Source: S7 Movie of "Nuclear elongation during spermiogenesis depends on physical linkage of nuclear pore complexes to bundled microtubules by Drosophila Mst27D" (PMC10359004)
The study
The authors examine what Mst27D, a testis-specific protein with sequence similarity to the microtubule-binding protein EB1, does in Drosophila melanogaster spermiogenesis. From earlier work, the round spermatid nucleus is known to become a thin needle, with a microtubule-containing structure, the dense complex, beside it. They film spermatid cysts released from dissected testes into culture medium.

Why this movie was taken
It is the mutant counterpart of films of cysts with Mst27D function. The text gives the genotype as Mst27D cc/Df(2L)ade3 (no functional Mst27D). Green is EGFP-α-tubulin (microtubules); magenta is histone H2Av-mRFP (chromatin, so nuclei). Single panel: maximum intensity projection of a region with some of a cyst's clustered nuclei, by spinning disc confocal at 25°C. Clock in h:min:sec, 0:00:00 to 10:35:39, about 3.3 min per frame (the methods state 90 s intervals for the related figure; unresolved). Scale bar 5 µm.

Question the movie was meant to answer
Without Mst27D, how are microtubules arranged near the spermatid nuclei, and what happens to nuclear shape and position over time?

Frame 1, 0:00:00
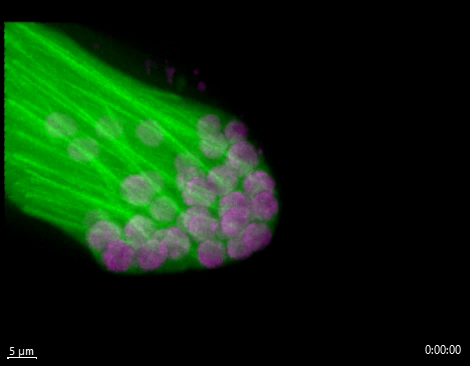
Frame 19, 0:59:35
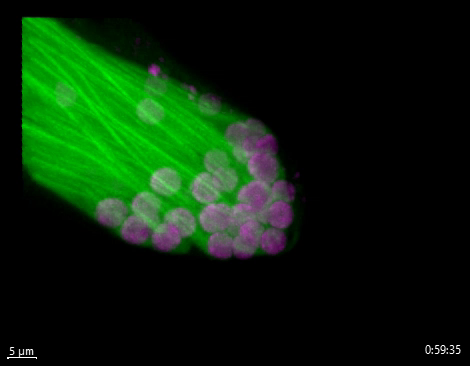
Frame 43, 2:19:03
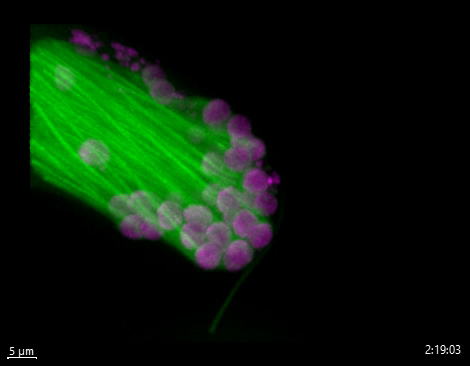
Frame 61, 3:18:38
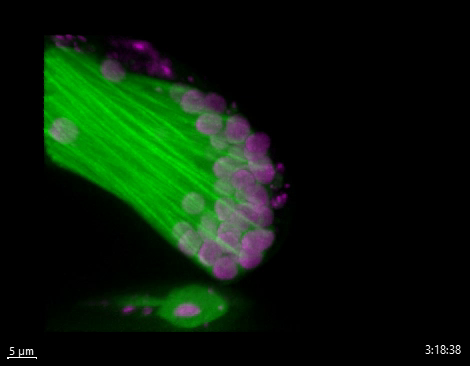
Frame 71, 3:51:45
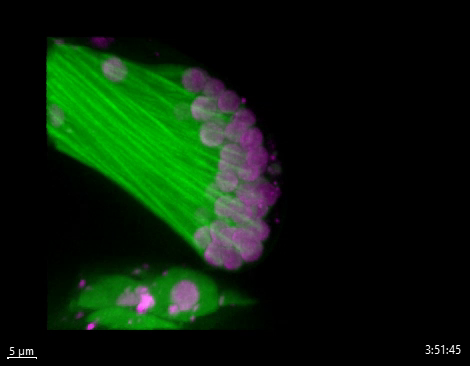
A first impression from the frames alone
Nuclei sort into two fates: some slide tailward in turn while most gather at the head. At least five nuclei slide tailward almost parallel to the microtubules, at about 0.1-0.2 µm/min for those tracked, and leave the view by 4:05. One held its place for the first hour before starting to slide. Neighbours on the near flank moved toward the head over the same hours. Opposite movement in one cyst suggests that attachment to the head end differs between nuclei and can be lost at different times (inference). Whether this depends on Mst27D is unknown.

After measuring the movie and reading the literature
A few sperm nuclei slide away from heads
In one mutant fly sperm bundle five nuclei slid tailward while most stayed or gathered at the head, and at least one nucleus in a normal bundle did much the same, so the mutation is not needed for it; the cause is unknown.

No movie here marks the basal body or whatever holds a nucleus at the head end, there are no 3D data, and only one mutant cyst was filmed. The reader's cause, attachment that differs between nuclei and is lost at different times, is therefore untested. What can be tested is the movement.

As a fly spermatid cyst polarizes, nuclei collect at one end and tails grow from the other. In this cyst without Mst27D, five nuclei move tailward. Three do so from the first frame, a fourth speeds up, and the fifth stays put for about an hour and then slides about 18 µm. Among tracked nuclei the fourth and fifth are the clear outliers: -5.2 and -4.7 µm against the median where the next is -1.8 (15 tracks), and later -8.9 for the fifth where the next is -1.0 (10 tracks). The fifth ends 12-19 µm from nuclei it began beside.

The rest of the description needs narrowing. Flank neighbours also drifted tailward in the first hour and stood nearly still in the second. Headward motion shows only from about frame 38, and part of it comes from the tip reference. The cyst rolls. Tilt is argued against only for the fifth nucleus; the others lie deep.

Controls matter most. In S4, with Mst27D, one nucleus slid +3.9 µm tailward against a median of -3.2 (14 others), and over the later window none of 21 others matched it. It kept its microtubule ribs. Another tracked nucleus went +5.0 over the longer window. A second candidate did not stand out: 2 of 20 others moved as far, although it drew away from all six nearest neighbours. In S3, one dense-complex focus went from 26 to 55 µm behind the head centroid in about 90 minutes, in a bending cyst. So loss of Mst27D is not needed. Whether it makes sliding commoner is unknown, and successive sliding in controls is not established.

The paper reports gradual redistribution, cyst motility and abnormal nuclear position in the mutant. Figure 7E shows nuclei among tail bundles. S10B, a drug-treated cyst, shows several foci strung out behind the head group, without comment in its caption. S12B shows Spag4 foci in mutants but does not settle attachment of sliding nuclei.

Scattered nuclei in orb2 mutants and lagging nuclei in Segregation Distorter males are known. What is left is a few time-resolved tracks. This is a modest finding, probably ordinary straggling, and its cause is open.

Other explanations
(1) Roll, twist or tilt (about 15%). Roll is real but keeps axial position. Tilt is argued against only for E (1 of 5), which starts beside similarly bright near-side nuclei and leaves them; brightness is only a depth proxy. A-D are dim, so probably deep, and tilt or bending could add to their motion. Fibre angle changed about 5° over frames 1-76. (2) Nucleus loses its basal body (about 10%). Untested in S7. Not required, since S4 slider 1 keeps ribs. S12B shows Spag4-EGFP foci near mutant nuclei in fixed tissue; authors report no obvious attachment defect. At mid stage the mutant foci and nuclei are disordered, so this is not excluded. (3) A frequency raised by loss of Mst27D (about 5%); not testable with one cyst. (4) Moving field edge or drift correction (about 5%): hastens exit of A-C, cannot separate neighbours.

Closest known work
Nearest: PMC10359004 (opened passages; source). Same: redistribution to one end, abnormal nuclear position in the mutant, and trailing foci visible in S10B. Left as new: time-resolved tailward sliding of single nuclei, in the mutant and at least once in an untreated control. PMC4022466 (opened passages): nuclei scattered along the cyst in orb2 mutants, fixed. PMC8284685 (opened passages): abnormal nuclei lag behind in Segregation Distorter cysts, later stage, fixed. PMC11423811 (opened passages): nucleus-centriole linkage fails in poc1 mutants; no cyst-scale motion. PMC13142455 (opened passages, preprint): live nucleus-centriole attachment in round spermatids. PMC7765066, PMC10645079, PMC11452195: search openings only.

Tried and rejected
Image-frame motion (field shifts). Green tip as sole reference (it jumps), so ranks and pair distances were added. S4 slider 2 as proof of successive sliding in controls: downgraded after ranking. S3 head reference by eye (30 to 59 µm): replaced by head centroid (26 to 55 µm); nearest-focus measure failed. Late tracking of track 32 after about frame 110 unreliable. S4 tracks break near frame 157, so windows avoid it. Full fate count in the crowded head not attempted.

